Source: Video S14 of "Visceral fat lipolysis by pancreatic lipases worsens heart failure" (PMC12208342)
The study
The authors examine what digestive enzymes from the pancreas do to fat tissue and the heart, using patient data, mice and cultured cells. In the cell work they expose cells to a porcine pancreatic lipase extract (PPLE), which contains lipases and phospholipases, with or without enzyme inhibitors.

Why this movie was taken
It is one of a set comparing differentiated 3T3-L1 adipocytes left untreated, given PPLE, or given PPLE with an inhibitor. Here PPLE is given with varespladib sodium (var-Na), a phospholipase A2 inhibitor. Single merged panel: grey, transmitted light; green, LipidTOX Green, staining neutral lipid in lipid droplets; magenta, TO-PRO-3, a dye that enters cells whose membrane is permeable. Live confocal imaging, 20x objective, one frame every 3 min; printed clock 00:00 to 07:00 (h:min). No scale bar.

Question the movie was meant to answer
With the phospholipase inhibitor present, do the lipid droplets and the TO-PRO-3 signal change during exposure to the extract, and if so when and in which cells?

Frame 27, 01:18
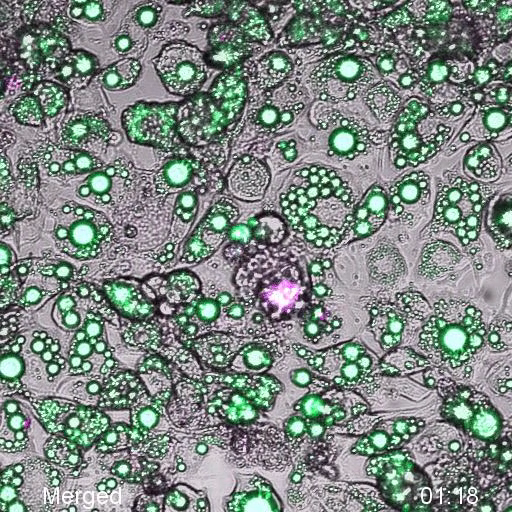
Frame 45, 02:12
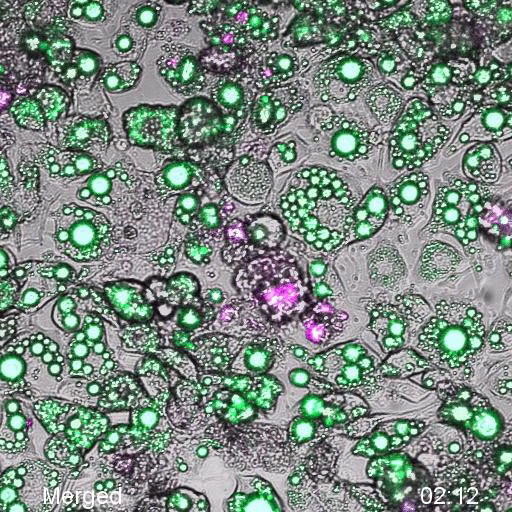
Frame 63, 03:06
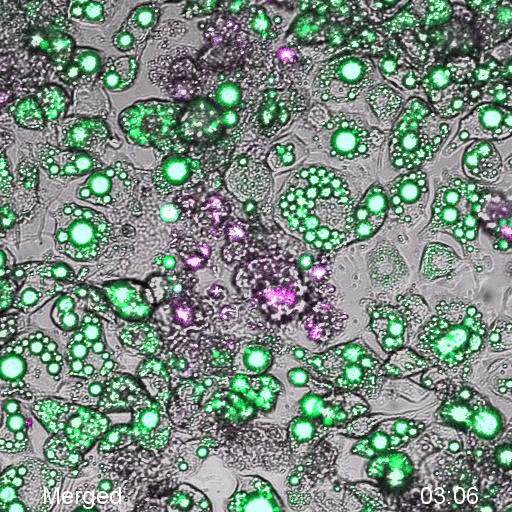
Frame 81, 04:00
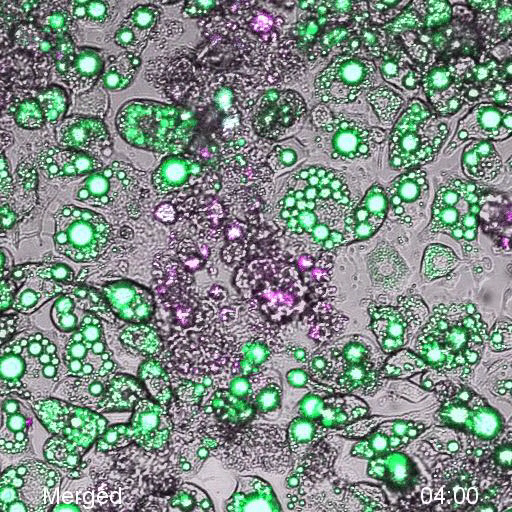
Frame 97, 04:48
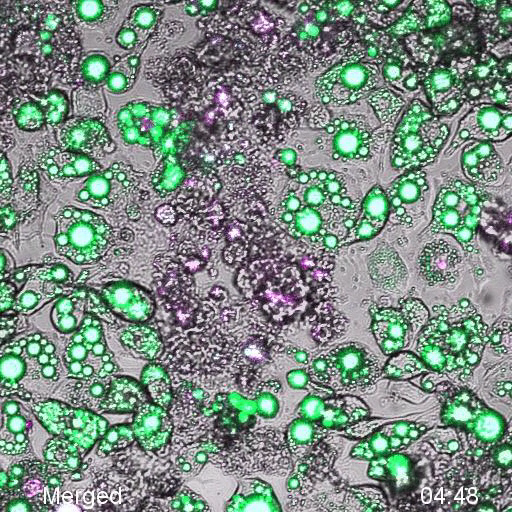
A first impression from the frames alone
TO-PRO-3 occupies former lipid droplets after a mixed LipidTOX/TO-PRO-3 stage. Seen: droplets change in place from LipidTOX alone, through overlap of both signals, to mainly TO-PRO-3, then become granular. The signal fills the droplet footprint and not a nucleus. Known: TO-PRO-3 is a cationic nucleic acid dye, and lipolysis yields fatty acids that ionize and form soaps. Inference: the dye may be entering a new anionic fatty-acid or soap phase at the site of lipolysis. It would then report lipid conversion as well as membrane permeability, so total TO-PRO-3 would not measure cell death. Spectral bleed-through, or nucleic acid adsorbing to the lipid, is still possible.

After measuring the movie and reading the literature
Death dye fills some fat droplets during digestion
In two movies of fat cells given a pancreatic enzyme extract, a dye meant to mark dead cells came to fill some former fat droplets within minutes, so part of its signal appears to follow fat digestion, although what the dye binds there is untested.

Fat cells exposed to pancreatic lipase extract lose their lipid droplets; LipidTOX follows neutral fat and TO-PRO-3 follows permeable cells. The first reader noticed TO-PRO-3 where droplets had been. That is confirmed for some droplets. What the dye binds there is untested: DNase, cell-free triolein with enzyme and dye, and raw channels are needed and are not available here.

In the main movie (field matches the PPLE + var-Na figure) the large central droplet passes from green to white to magenta in one outline, from red/green/blue 159/228/194 at frame 20 to 213/152/215 at frame 31. A multi-lobed group does the same near frames 103-113 and turns granular. Of new TO-PRO-3 objects, 9 of 24 lie mostly on former droplet here and 15 of 61 with extract alone, so 24 of 85; many of the others (43 of 85) hardly overlap droplets. By pixels the overlap is 49% against 21% by chance, and 35% against 14%.

Controls without active lipase differ. With phospholipase alone 2 of 30 objects overlap, below chance by pixels, and a stained nucleus lies against green droplets for at least four hours. With orlistat 0 of 5 overlap, but this control is weaker: TO-PRO-3 in its two bright dead cells drops abruptly at frame 7 and few objects follow. Bleed-through or lensing should have appeared in the phospholipase movie and did not.

Results against a broad claim: in the main movie only 12% of green pixels beside TO-PRO-3 turned magenta within two hours and 61% stayed green, compared with 81% and 0% for extract alone. This may reflect the inhibitor, which is inference. The combined recombinant-enzyme movie shows the change by eye, but its pixel test was null, 0.176 against 0.174. There is one movie per condition.

Dependence on active lipase is thus supported by comparison, not proved. A fatty acid or soap phase that collects a cationic dye is the likeliest cause; nucleic acid trapped in the digested droplet is the main rival, since released dsDNA is highest with both enzymes.

The paper uses TO-PRO-3 as a measure of dead cells. Its figures contain the pattern and the contrast, without comment in the passages I read. The practical consequence, inferred, is that TO-PRO-3 counts with active lipase may include converted droplets. LDH leakage, reported separately, still supports cell injury. No earlier report appeared in open abstracts; only the source paper was opened, and its reference 32 was not available.

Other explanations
1. Nucleic acid or chromatin from dying cells in or on the digested droplet. For: TO-PRO-3 is a nucleic acid dye; dsDNA release is highest with HbPLA2 + lipase (Fig. 7G). Against: by eye it fills the whole droplet section, though the centre is saturated so rim-first entry cannot be decided. Not excluded: 0.3.
2. Binding to enzyme or protein on or in the droplet. For: PNLIP-mCherry signal on droplets in S18. No test of dye binding: 0.1.
3. LipidTOX bleed-through or lensing. Against: intact bright droplets are not magenta, magenta rises as green falls, S16 with the same dyes lacks it: <0.03.
4. Far-red autofluorescence or scatter of soap: no no-dye control; 0.03-0.05.
5. A nucleus over or under a collapsing droplet. Could explain some of the 24 objects; unlikely for the multi-lobed group converting together: <0.05 for the named cases.

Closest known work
Only PMC12208342 (source) was opened. Same: same cells, dyes and movies, TO-PRO-3 rise in parallel with LipidTOX loss, dead cells keeping droplets with orlistat. Left as new: that some TO-PRO-3 signal occupies former droplet sites, depends on active lipase across these movies, and so may enter the death count.
Not opened, title/abstract opening only: PMC6482146 (extracellular nucleic acid makes propidium iodide misjudge bacterial viability; no lipid); PMC7428273 (far-red cyanines brighten on albumin; no droplets); PMC11684810 (lipolysis of circulating triglyceride in pancreatitis).
Ref. 32 of the source was not found by my searches and not read; it may show similar images.

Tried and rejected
- First population script printed nothing; rerun.
- 10-frame window: weaker, main 0.34 vs 0.20, S13 0.18 vs 0.14, S15 0.00 vs 0.36, S16 0.07 vs 0.26. The 20-frame window was chosen afterwards.
- Threshold 90: main 0.59 with null up to 0.47 (5 objects), S16 0.28 with null 0.01-0.61 (3 objects); not relied on. S13 0.36 vs 0.18.
- S18 pixel test null, 0.176 vs 0.174; mCherry and saturation limit it, but it is not support.
- Main fate test: only 0.12 of green pixels beside TO-PRO-3 turn magenta in 2 h, 0.61 stay green.
- S15: only 0.45 stay green, and its TO-PRO-3 drops abruptly at frame 7.
- Radial profile: S13 droplet centre saturated.
- Searches found no report of TO-PRO-3 in digested droplets; open titles and abstracts only.

